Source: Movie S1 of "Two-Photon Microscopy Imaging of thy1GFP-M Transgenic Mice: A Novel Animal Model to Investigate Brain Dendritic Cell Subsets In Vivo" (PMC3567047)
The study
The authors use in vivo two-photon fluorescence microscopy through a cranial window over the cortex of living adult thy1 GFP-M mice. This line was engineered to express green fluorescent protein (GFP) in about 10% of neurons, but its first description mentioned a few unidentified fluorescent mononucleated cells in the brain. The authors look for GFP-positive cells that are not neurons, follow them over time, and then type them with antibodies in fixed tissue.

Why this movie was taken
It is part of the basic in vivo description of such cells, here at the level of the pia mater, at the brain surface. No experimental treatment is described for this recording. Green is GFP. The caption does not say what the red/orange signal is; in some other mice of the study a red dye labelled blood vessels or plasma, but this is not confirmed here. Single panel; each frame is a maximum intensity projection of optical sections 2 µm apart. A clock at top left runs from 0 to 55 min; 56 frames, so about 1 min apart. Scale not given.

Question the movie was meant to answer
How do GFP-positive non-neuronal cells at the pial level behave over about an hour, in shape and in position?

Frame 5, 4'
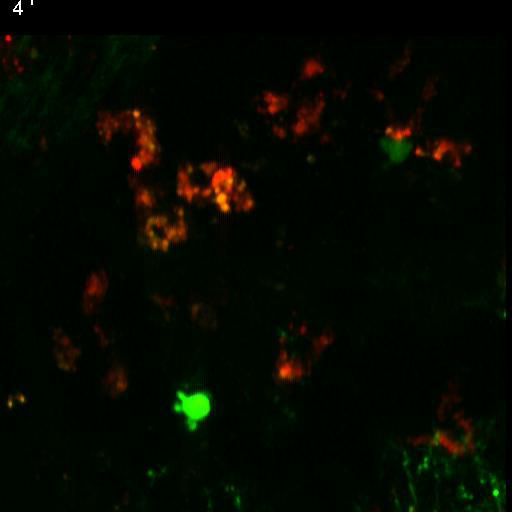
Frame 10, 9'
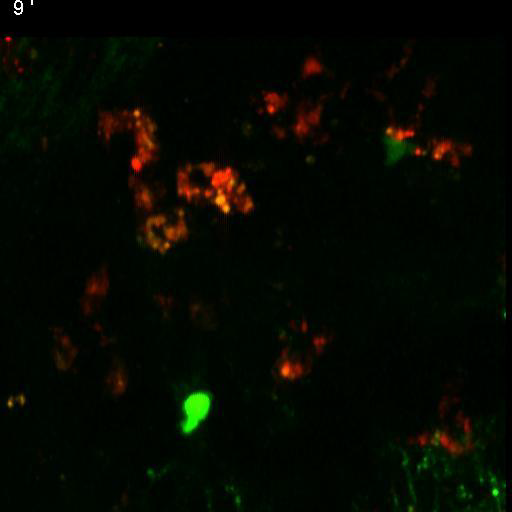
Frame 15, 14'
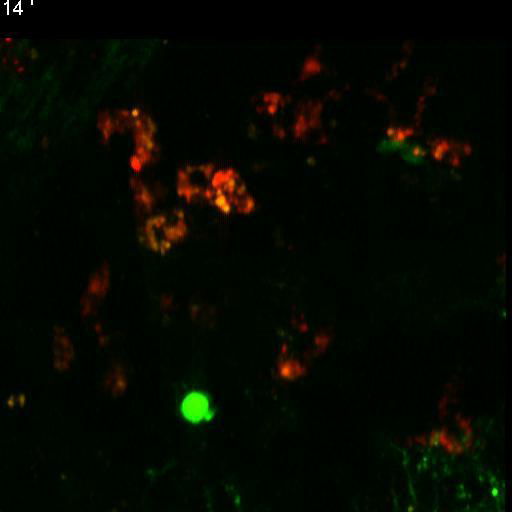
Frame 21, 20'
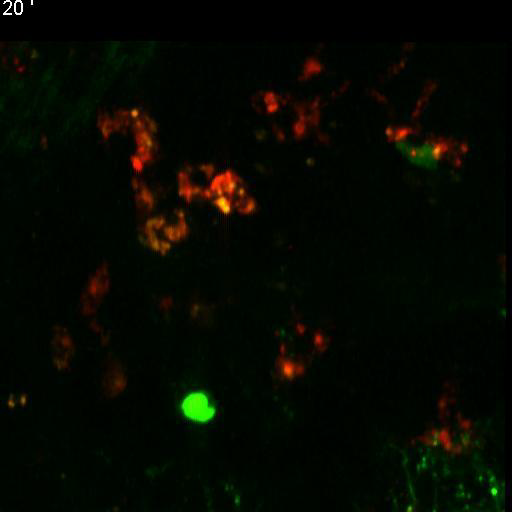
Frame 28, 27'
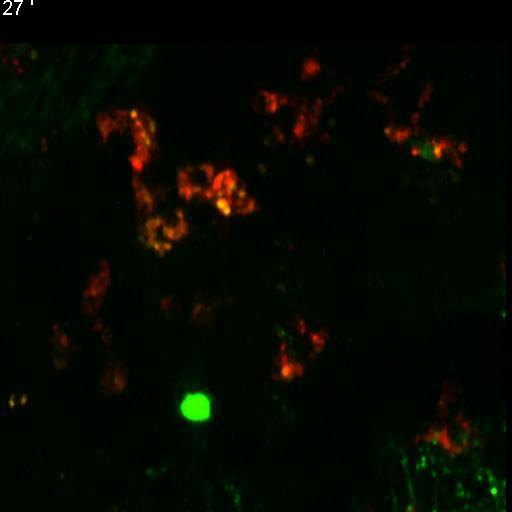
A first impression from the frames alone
The dimmer cell crawls from one granular cluster to the next. The cell is compact at the first cluster until about 9'. It stretches along the clusters with two lobes and a waist by 14', shifts its bulk forward by 20' with a trailing tail, and is compact at the second cluster by 22' to 23'. The neighbouring granules do not move with it. This front-filling, rear-emptying sequence fits an amoeboid step (established knowledge). The route along the clusters suggests guidance by phagocytes or by an unlabelled vessel or fibre (inference).

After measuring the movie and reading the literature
Faint cell crawls between two granular clusters
At the surface of a living mouse brain, one faint green immune-like cell stretched from one granular cluster to the next, moved its body across and pulled in its tail, which is ordinary crawling; nothing shows that the clusters guided it.

Two things were not testable or came out negative. There are no z stacks and no vessel, collagen or macrophage label, so the cause of the movement and of the route is untested. The one guidance test possible here went against guidance.

What is seen is one step by one faint GFP-positive cell, the only such cell in the movie. It lies at the first granular cluster at frame 10, pushes a front forward from frame 12, has two lobes and a waist, and is compact at the second cluster by frames 23-24. The front advances from frames 12 to 20 while the rear stays put until frame 17 and then retracts. The centroid moves about 30 px whatever bleed factor is used, and the two clusters barely move during the step.

I read this as a single amoeboid-like step. The bridge between the lobes is 30-38 grey levels above a background with SD 2-3, which argues against two cells trading places. It does not exclude it: this is a projection, the total signal falls by about a third by frame 14 and recovers by 22, and the cell fades from view by frame 33, probably by leaving the imaged depth (inference).

Guidance by the clusters is not supported. My earlier p of about 0.05 came from a faulty test. With a cleaner red mask and the right frames, random tracks that also start beside a granule stay as close to red in 30-40% of cases. Movie S4 does not settle it: its tracked cell touches small red spots for nine frames and then moves on away from them, and its red marks blood vessels. Crawling with shape changes repeats in 2 of 3 other movies (S3, S4).

The reader's statement that granules stay still needs a correction. The single bead between the clusters shifts about 4 px backwards as the cell passes. Traction is possible, but it is one bead, colours overlap, and it does not settle back at its starting place.

The source caption already mentions a faintly GFP-positive moving cell at top right; Figure 1A shows it unmarked, and Figure S1 adds nothing on it. The text calls meningeal cells mainly sessile and filters out movement under 2.0 um/min. This cell averages about 0.4 um/min by the figure's bar, or about twice that if the bar is wrong, so the filter would probably hide it. Similar process-extending CD11c cells are known in mouse meninges (PMC4400075). The event is real and ordinary for a leukocyte.

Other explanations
For the step: 
1) Two cells alternately entering the imaged depth, about 0.07. Against: a bridge 30-38 levels above background, one steadily advancing front, and a rear that retracts last. For: the dip and recovery of total signal, later fading, no z. 
2) Drift, focus or bleed, about 0.02: clusters static, result the same with three bleed factors. 
3) Passive carriage in CSF, about 0.03: too slow and accompanied by stretching; the cell the caption calls floating appears suddenly at minute 25. 
For the route, given a real step: 
a) free crawling that happened to start beside a cluster, about 0.45 (corrected null); 
b) confinement by an unlabelled vessel, fibre or pial fold, about 0.40, untested; 
c) guidance by the granular cells, about 0.15, corrected null against it.

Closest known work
Nearest: PMC3567047 (opened; the source) already notes this very cell as moving and describes the same kind of shape-changing GFP+ cells. Left as new: only the stage-by-stage description of one step, and the bead shift. 
PMC4400075 (opened in part): CD11c-EYFP cells in uninfected mouse meninges extend and retract processes, mostly on dural vessels; no step between granular clusters in the passages read. 
PMC5116921 (opened in part, review): T cells scan the pial surface and contact leptomeningeal phagocytes, contacts suggested to guide them; precedent for the guidance idea, but T cells in autoimmune disease. 
PMC5865173 (opened in part): motile amoeboid and bipolar myeloid cells in inflamed spinal cord. 
PMC9869768, PMC11068741 (search only): amoeboid migration of immune cells; rear contraction in confined monocytes.
Searches covered open titles and abstracts only.

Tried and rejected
Guidance: first null withdrawn (contaminated mask, wrong starting frame); corrected null gives p 0.30-0.40 when tracks start near a granule. My first S4 control (213-324 px from red) used only one large patch and is withdrawn; small red spots do touch that cell in frames 4-12. Constant total signal: not found. Bead recovery: withdrawn, the bead sits at 414 after the cell fades. Bead shift as colour artefact: less likely because luma shows it too, but red and green overlap in a compressed file and only one bead exists. Whole-field granule tracking jumped between neighbours and was dropped for patch registration. The 'bright area' readout in a check used the wrong window; replaced in a check. Local registration of the upper strands jumps between about 0 and -1.9 px and was not used.

